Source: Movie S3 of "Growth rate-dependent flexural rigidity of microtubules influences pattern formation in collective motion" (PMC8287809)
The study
The authors measure the flexural rigidity (bending stiffness) of single microtubules in vitro from their shapes over time, and ask how localization precision and growth rate, varied through tubulin concentration, bear on the measured value. Tubulin is purified from porcine brain; there are no cells.

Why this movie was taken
It is one of four example recordings (20, 30, 50 and 100 μM tubulin); this one is 50 μM. A microtubule extended from a biotinylated seed and stabilized with paclitaxel is held at one end on a streptavidin-coated gold stripe; its right segment is free in buffer at about 25 °C. Epifluorescence, 100× objective. The microtubule is orange red; a related figure shows the gold stripe as light orange. The green in the background is not explained. Single panel; scale bar 5 μm. Stated acquisition 2.5 frames/s, playback 15× real time; the printed clock runs 00:00 to 01:00 (probably min:s), which does not match 241 frames at that rate, so the frame interval is uncertain.

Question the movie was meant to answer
How do the shape and position of the free segment behave over time when only thermal forces act on it?

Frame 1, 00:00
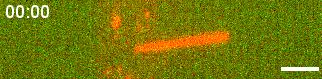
A single microtubule is held like a cantilever: one end is fixed to a gold stripe through biotin-streptavidin bonds on its seed, and the rest projects into buffer. Its wall is a hollow tube, about 25 nm across, of αβ-tubulin dimers stacked into protofilaments that bond side by side, which makes it very stiff for its mass. Paclitaxel stabilizes the lattice against disassembly, so length should stay nearly constant. With no motors or cell present, water molecules striking the filament should be the main source of bending, while lattice elasticity and viscous drag oppose it. The size of the shape fluctuations therefore reports flexural rigidity: a stiffer lattice wanders less. In other work, microtubule persistence lengths are usually put at 1–5 mm (PMC8866476), so a free segment of about 10 μm would be expected to swing by about 0.25 to 0.6 µm rms at its tip.

Here the microtubule, about 12.5 μm long, is almost straight and slightly tilted, with no obvious curvature, as expected for a filament far shorter than its persistence length. A faint band, probably the stripe, runs under roughly its inner 3 µm, so probably 9–10 µm is free; the bright patches on the band are probably bound tubulin or seeds. The free end looks broader than the held end, perhaps from defocus or motion during exposure. One frame cannot separate resting shape from a momentary thermal bend.

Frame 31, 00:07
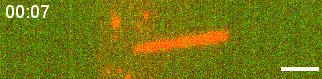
Random molecular collisions are probably nudging the free segment sideways, while lattice elasticity pulls it back. Its tip flips across its mean position almost from one recorded step to the next: it rises about 0.4 µm, falls nearly 0.8 µm in a single step at 00:01, is high again by 00:02, low at 00:03 and mostly high from 00:04 to 00:06. Over these seven seconds it spans about 0.8 µm, roughly 0.2 µm rms, without sustained drift in one direction, which fits thermal fluctuation about a resting tilt. One tip position predicts the next hardly at all, so the slowest bend probably relaxes within the frame interval, about a quarter of a second by the printed clock.

The middle moves only about a quarter as far as the tip and the held end by a few hundredths of a micrometre. Pivoting at the visible end, which would make the lattice seem softer than it is, would carry the middle about half as far, so bending is favoured. The whole filament broadens at 00:03 and sharpens by 00:05, suggesting a focus change, perhaps with some out-of-plane motion. Length stays about constant, consistent with paclitaxel stabilization.

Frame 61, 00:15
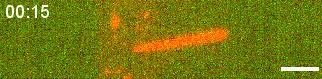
The free segment keeps fluctuating without settling into a new posture. Its tip crosses its mean position many times between 00:07 and 00:15, by as much as about 0.5 µm in one recorded step, with its lowest point at 00:11 and its highest at 00:13, and ends about 0.2 µm above where it began. These reversals, around a held end that stays put, again fit random thermal forcing opposed by lattice elasticity.

The motion is small for a microtubule of low rigidity. A 10 µm cantilever with a 1 mm persistence length should show tip deviations of about 0.6 µm rms, whereas the tip here spans about 0.7 µm with an rms near 0.2 µm. With 9–10 µm free, that points to a persistence length of several millimetres. Averaging within each exposure or contact with the surface could also shrink the motion. The tip often looks broader than the held end, consistent with out-of-plane tilt or motion during exposure. Length is unchanged, as expected for a paclitaxel-stabilized lattice.

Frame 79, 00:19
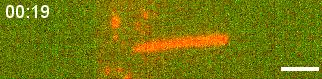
The free segment makes its widest excursion so far, through abrupt reversals. Its tip drops about 0.3 µm in one recorded step at 00:15, climbs roughly 0.65 µm to a peak at 00:16, loses 0.6 µm in the next step and nearly regains the peak at 00:17. It then works down, turning back several times, to its lowest point of this interval at 00:19, about 0.9 µm below the peak. Steps this fast, probably a fraction of a second each, show how quickly collisions with water and elastic recoil can shift this slender filament, and the reversals on the way down argue against a steady force.

The wider range does not mean a softer lattice. The tip's rms deviation is still about 0.2 µm, and extremes widen as more samples are taken, so the case for a persistence length of several millimetres stands. At 00:19 the distal half lies slightly flatter than the held part and the middle moves about a fifth as far as the tip, which favours elastic bending over pivoting at the anchor. The held end barely moves and length is unchanged.

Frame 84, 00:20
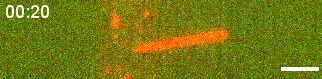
The free segment swings back from its lowest excursion, as expected when lattice elasticity restores it while water collisions keep kicking it. Its tip barely moves at first, climbs about 0.3 µm in one recorded step, slips slightly, then gains more to end roughly 0.6 µm higher by 00:20, near the upper part of its range. The uneven rise fits random forcing plus recoil; the two cannot be separated here.

Most of the movement belongs to the outer half: the middle rises only 0.1–0.2 µm, and the flattened distal part comes into line with the rest. Rigid pivoting at the left end would lift the middle about half as far as the tip, so this strengthens the case for distributed bending. The middle's share, about a quarter, is close to what a cantilever with its outer 9–10 µm free would give, its inner part being held on the stripe. At that length a 1 mm persistence length would give roughly 0.5 µm rms, more than twice what the tip has shown so far. Brief broadening near the tip may reflect motion during exposure or defocus.

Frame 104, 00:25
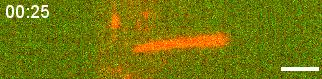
Thermal kicks carry the free segment down again in a faltering way. Its tip sinks a little, jumps about 0.3 µm up at 00:22, then falls almost 0.6 µm within the same second. It recovers to near its mean, wanders there by less than 0.2 µm until 00:24, then drops to its lowest point of the interval at 00:25, roughly 0.6–0.7 µm below where it began. The reversals argue against a steady pull or flow.

The microtubule visibly bends as it drops: at 00:25 its distal part lies flatter than its inner part, as at 00:19, while the held end stays put and the middle shifts only 0.1–0.2 µm. That again favours lattice bending over anchor pivoting.

The filament looks straightest when high and curved when low. The unstressed lattice may therefore be slightly curved, with its mean position below straight, or the sampling may be too short to be symmetric. Rigidity must thus be judged from deviations around the mean shape. The broad tip at 00:25 may reflect motion or defocus; length is unchanged.

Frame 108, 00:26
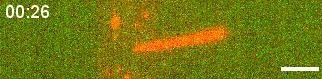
The free segment recoils upward from its low, bent posture, probably through stored lattice elasticity together with fresh thermal kicks. Its tip rises about 0.3 µm, then a little more, drops back roughly 0.3 µm, and finally jumps almost 0.7 µm in one recorded step, ending 0.8–0.9 µm above its 00:25 position. The reversal on the way argues against a simple return after a single push. Such a step within about a quarter of a second is plausible for 9–10 µm of free lattice: with a 1 mm persistence length its slowest bend should relax in about 0.3 s, and a stiffer lattice relaxes sooner.

The middle rises only 0.1–0.2 µm while the held end stays put, again favouring lattice bending over pivoting. The distal part flattens again during the dip, then ends in line with the inner part. Any opposite steepening is under one degree, too small to trust, so the high posture still looks nearly straight and the low one curved. That fits a resting shape slightly flattened toward the tip, with fluctuation to both sides of it.

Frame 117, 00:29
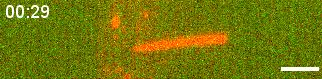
Thermal bending brings the free segment down from its high posture unevenly. Its tip falls about 0.5 µm by 00:27, recovers by 0.2–0.4 µm with a small hesitation by 00:28, then drops again by roughly 0.5 µm to 00:29, staying above its 00:25 low. Elastic recoil probably favoured the first fall, while the rise and second fall point to new random kicks.

The lattice loses its slight upward steepening and ends with its distal part flatter than its inner part, while the held end stays put and the middle moves only about 0.2 µm. This continues to favour bending over pivoting and fits fluctuation around a nearly straight shape.

The smallest tip shifts, near 0.1 µm, may be no more than localization error. Such error adds apparent motion and makes a microtubule seem softer, whereas motion averaged within an exposure makes it seem stiffer, so both affect the inferred rigidity. Length remains unchanged.

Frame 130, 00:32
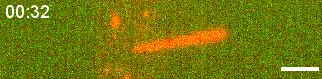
Thermal kicks drive the free segment through its lowest and most bent posture so far, yet it ends the interval high. Its tip first rises about 0.3 µm, drops about 0.6 µm at 00:29 to lie some 0.2 µm below its 00:25 low, then springs back nearly 0.8 µm in the next recorded step. It sinks unevenly by about 0.5 µm to 00:31, then climbs, falls and climbs again by 0.4–0.5 µm at a time, to end high at 00:32. Recoil of the bent lattice probably favoured the rapid return, perhaps aided by a kick; the repeated reversals argue against a steady lifting force, and the last height is held for one recorded frame only.

The distal lattice lies 5–6° flatter than the inner part at the 00:29 low, but only about 2° flatter at 00:32, while the held end stays nearly fixed. At 00:32 the middle is raised by about 0.15 µm along with the tip and the distal part does not steepen, so tip height alone does not capture the shape. Broadening of the outer part, probably motion during exposure, makes this tentative.

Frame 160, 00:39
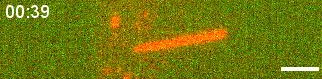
The free segment keeps swinging within a bounded range, as expected when lattice elasticity confines thermal motion. Its tip sinks about 0.3 µm by 00:34, rises roughly 0.5 µm by 00:36, falls about 0.7 to 0.8 µm by 00:37, then climbs back to end near its 00:32 height.

That return does not show a raised resting posture, because the tip visited both high and low positions in between. The spread has not grown beyond earlier excursions, which argues against a loosening anchor or weakening lattice. With an estimated bend relaxation time of a few tenths of a second, postures seen a second or so apart are probably almost independent thermal samples.

The distal lattice steepens at 00:36 and flattens at 00:37, while the held end stays put and the middle moves at most about 0.2 µm, again favouring bending over pivoting. The microtubule looks narrower at 00:39 than at 00:32 despite similar tip height, so the earlier broadening was probably defocus or motion during exposure. Its length remains unchanged.

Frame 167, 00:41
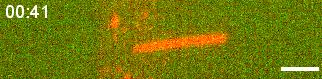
Thermal forcing keeps moving the free segment within almost the same range. Its tip falls about 0.5 µm by 00:40, stays low to within about 0.1 µm for three recorded frames, rises roughly 0.7 µm in one step to its highest point so far, then falls in stages during 00:41 to finish about 0.6 µm below its 00:39 height.

The brief stay followed by a quick rise could suggest bends that persist under viscous drag. Over the recording so far, however, one tip position predicts the next hardly at all, so the stay is more probably a chance repeat. The slowest bend therefore seems to relax within about a quarter of a second, and nearly every frame is a fresh thermal sample. Such fast relaxation is what a stiff, fairly short cantilever should show.

The distal lattice flattens when low and comes into line or slightly steepens when high. The middle moves about a quarter as far as the tip while the held end stays put, so bending remains favoured, with a little pivoting still possible. Range and length show no sign of softening or disassembly.

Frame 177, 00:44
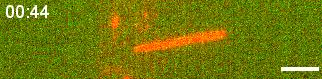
Thermal kicks lift the free segment out of its low posture, throw it back, and lift it again. Its tip rises about 0.4 µm by 00:42, then drops about 0.45 µm within that second to slightly below where it began, rebounds by nearly 0.3 µm, and drops back at 00:43. It then climbs unevenly and ends at 00:44 about 0.55 µm above its 00:41 position, most of the gain coming in the last recorded step. All of this lies within the range already visited, so the lattice shows no sign of softening, and the complete loss of the first rise argues against a steady lifting force.

The distal lattice lies about 4° flatter than the inner part at the low points in 00:42 and 00:43, and comes nearly into line when the tip is higher. Across the interval the middle rises about 0.2 µm, a third of the tip's rise, around a held end that stays put. Bending of the free lattice is favoured, as before, though localization error in single frames leaves room for slight anchor pivoting.

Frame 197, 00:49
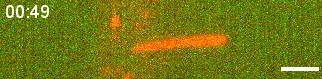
Thermal kicks flip the free segment up and down, and then it makes the largest rapid swing so far. Its tip drops about 0.65 µm within 00:44, recovers at 00:45, dips about 0.4 µm by 00:46 and rises to a peak at 00:47. After hovering near its mean, it jumps about 0.5 µm in 00:48 to a still higher peak, then falls about 1 µm in two recorded steps, roughly half a second, to a low, bent posture at 00:49. Elastic recoil probably favoured the first step and a fresh kick the second, which carries the lattice well past its mean. The span still matches the full range of earlier excursions, so the lattice shows no softening.

The distal lattice is slightly steeper than the inner part at the 00:48 peak but almost 4° flatter at 00:49, around a fixed held end. In that fall the middle drops about 0.2 µm, a fifth of the tip's movement. Pivoting at the visible end would give about half, and bending over the whole visible length about a third. A fifth fits a lattice free over its outer 9–10 µm and held along the inner part.

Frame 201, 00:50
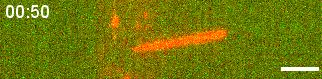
The free segment recoils from its low, bent posture, and fresh thermal kicks probably carry it on upward. Its tip rises in the same direction at every recorded step, by about 0.1–0.3 µm each time, and ends roughly 0.8 µm higher at 00:50. Pure elastic recoil against viscous drag should slow as the lattice nears its mean shape. This rise does not slow, so random forcing probably added to it, and such a run can arise by chance without a steady pull.

The distal lattice, flatter than the inner part at 00:49, ends in line with it or slightly steeper. The middle rises only about 0.1 µm and the held end stays put, less than pivoting or simple bending over the whole visible length would give, as expected if the inner part is held on the stripe; higher bending modes and localization error could also contribute. The tip's brief broadening early in the rise fits motion during exposure.

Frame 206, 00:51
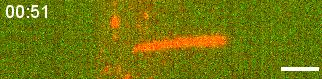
The free segment gives back the height it had just gained, as expected when elastic recoil and thermal kicks can drive a stiff filament either way. Its tip falls about 0.5–0.6 µm in three unequal steps by the end of 00:50, hardly moves for one recorded step, then drops another 0.4–0.5 µm by 00:51, about 0.9 µm in all. Recoil probably favoured the early fall, but the last drop takes the lattice into a bent posture, so a fresh kick probably drove it. A fall of similar size following so soon weakens any reading of the steady rise before 00:50 as a sustained pull.

The lattice goes from nearly straight to clearly flatter in its distal half, by 5–6°, while the held end stays put and the middle falls only 0.1–0.2 µm. That again favours bending over pivoting, with 9–10 µm probably free. The tip is as low as at its 00:29 low, and the lattice is bent by a similar amount. Length is unchanged.

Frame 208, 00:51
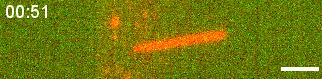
The free segment springs back from its low, bent posture, probably as the bent lattice releases its elastic energy, perhaps with help from a fresh thermal kick. Its tip rises about 0.7 µm in one recorded step, then only about 0.1 µm more, which is near localization error. A fast return that slows as the filament straightens is what elastic recoil against viscous drag would give, unlike the unslowing rise before 00:50. By the printed clock the first step lasts about a quarter of a second, longer than the relaxation time expected for so stiff a lattice, so a random kick could produce the same pattern.

The distal lattice returns close to the line of the inner part, remaining 1–2° flatter, while the middle rises only about 0.2 µm and the held end stays put. This again favours bending over pivoting, with roughly 9–10 µm free. Length is unchanged.

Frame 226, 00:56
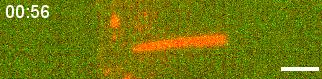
Thermal kicks keep the free segment wandering within its established range before it drops into a low, bent posture. Its tip falls about 0.4 µm by 00:52, recovers by 00:53 and reaches its highest point of the interval within 00:54. It then descends about 0.3 µm by 00:55 and another 0.6 µm by 00:56. These samples are roughly 0.75 s apart, probably longer than the estimated relaxation time, so even the successive falls need not reflect a persistent force.

The distal lattice ends flatter than the inner part, while the middle falls about 0.2 µm, roughly a third of the tip's net 0.6 µm, and the held end stays put. That favours bending over pivoting and allows most of the visible length to be free.

Early in 00:54 the tip broadens while the held end stays sharp, so movement during exposure or out-of-plane tilt is likelier than a whole-field focus change. The length and the fluctuation range show no sign of disassembly or softening.

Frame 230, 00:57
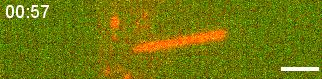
The free segment recovers from its low, bent posture in two separate rises, as expected when elastic recoil is repeatedly interrupted by thermal kicks. Its tip climbs about 0.3–0.4 µm in one recorded step, hardly moves in the next, slips back roughly 0.2–0.3 µm, then rises about 0.5–0.6 µm to finish about 0.6 µm higher at 00:57. Recoil alone would carry the lattice smoothly toward its mean shape. The slip partly restores the flattened distal posture, so a fresh kick probably drove it, unlike the uninterrupted return at 00:51.

The distal lattice ends in line with the inner part. The middle rises about 0.1–0.2 µm while the held end stays put within localization error, again favouring bending over pivoting but not fixing the free length. The distal part also sharpens after the first step, so its earlier breadth was probably motion or tilt. The microtubule keeps its length and stays within its established range.

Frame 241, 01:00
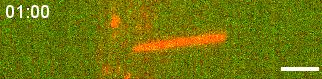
Thermal kicks move the free segment only modestly in this last stretch. Its tip drifts down about 0.3 µm by 00:58, recovers most of that by 00:59, then falls again by roughly 0.4 µm and stays there, net 0.3–0.4 µm lower at 01:00. The distal lattice flattens slightly when low, while the middle falls only 0.1–0.2 µm and the held end stays put, consistent with bending.

Over the recorded minute the microtubule has kept its anchor and wandered around a nearly straight, tilted mean without lasting drift, as expected for thermal forcing opposed by lattice elasticity. Its visible length is about 2% shorter at the end, some of which is probably fading of the fluorescence. The tip's deviation is about 0.23 µm rms within a range of about 1.2 µm. With 9–10 µm free, that gives a persistence length near 5 mm, or about half that if the unreported exposure filled the whole frame interval. Reported values are 1–5 mm (PMC8866476). One frame's tip position hardly predicts the next, which fits a stiff lattice that relaxes in under about 0.1 s; extra drag near the surface would have made the motion slower, not smaller.

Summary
A microtubule acts here as an elastic cantilever. Lateral bonds between its tubulin protofilaments resist bending, paclitaxel stabilizes the lattice, and biotin-streptavidin bonds hold one end on gold. With no motors or cell present, collisions with water probably bend it, while elasticity restores it and viscous drag slows it. The roughly 12.5 µm filament began nearly straight at 00:00, with its inner 3 µm or so on the stripe and probably 9–10 µm free. Its tip flipped to both sides of its mean throughout, with the lowest, distally flattened postures at 00:29, 00:49 and 00:51 and the highest at 00:36, 00:40 and 00:48. Several swings covered 0.7–0.8 µm in one recorded step, as at 00:01 and 00:29, and one covered about 1 µm in two steps at 00:48–00:49. The tip deviated by about 0.23 µm rms within a total range of about 1.2 µm. The middle moved only about a fifth as far and the part on the stripe hardly at all, favouring bending over anchor pivoting. At 01:00 the tip lay close to its starting height, and the filament showed no detachment or progressive softening; its visible length fell by about 2%, partly as the fluorescence faded.

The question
The movie answers this well for one filament. The free segment fluctuates rapidly and irregularly around a nearly straight, tilted mean, about equally far up and down, and its spread does not grow over the minute. One tip position hardly predicts the next (correlation about 0.1), so by the printed clock the slowest bend relaxes within about a quarter of a second and nearly every frame is a fresh thermal sample. The frames at 00:29 and 00:51 show the low, bent posture, 00:40 the high, straighter one, and 00:00 and 01:00 intermediate positions without lasting drift. Fluctuation that grows toward the free end from the stripe edge is what thermal bending of a clamped lattice predicts, though a steady weak flow that only shifts the mean cannot be excluded. The rigidity is known only roughly, because the exact free length and exposure time are uncertain. Nor can one filament at 50 μM show an effect of growth rate.

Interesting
First, the lattice is curved when low (00:29, 00:51) but straight or very slightly opposite when high (00:36, 00:40). The bend varies steadily with tip height around a mean shape whose distal half lies about 1° flatter than the inner part. The unstressed lattice may therefore be slightly curved, perhaps from lattice defects or protofilament arrangement, and rigidity must be read from deviations around that shape. Confidence is moderate, since a bent attachment or a steady flow could do the same. Averaging shapes of many filaments, and reversing any flow, would test this.

Second, the tip's spread is small for a 1 mm persistence length, which would give about 0.5 µm rms. The measured spread suggests roughly 5 mm, or about 2.5 mm if each exposure filled the whole frame interval, toward the middle or top of the 1–5 mm reported elsewhere (PMC8866476). The example microtubules from 20 and 30 μM tubulin keep more memory from frame to frame, with correlations near 0.3 and 0.6, as softer or longer free filaments would. Their free lengths were not matched, so this does not rank rigidity by tubulin concentration. Confidence is moderate that this lattice is stiff and low on the exact value. Marking the stripe edge and shortening exposures would settle it.

Third, the distal part sometimes broadens, then sharpens, while the held end changes much less (00:49, 00:54), whereas at 00:03 the whole filament broadens as in a focus change. The filament may also bend out of plane, which a two-dimensional analysis misses. Confidence is low to moderate, because motion during exposure looks similar. Three-dimensional tracking with strobed illumination would decide.

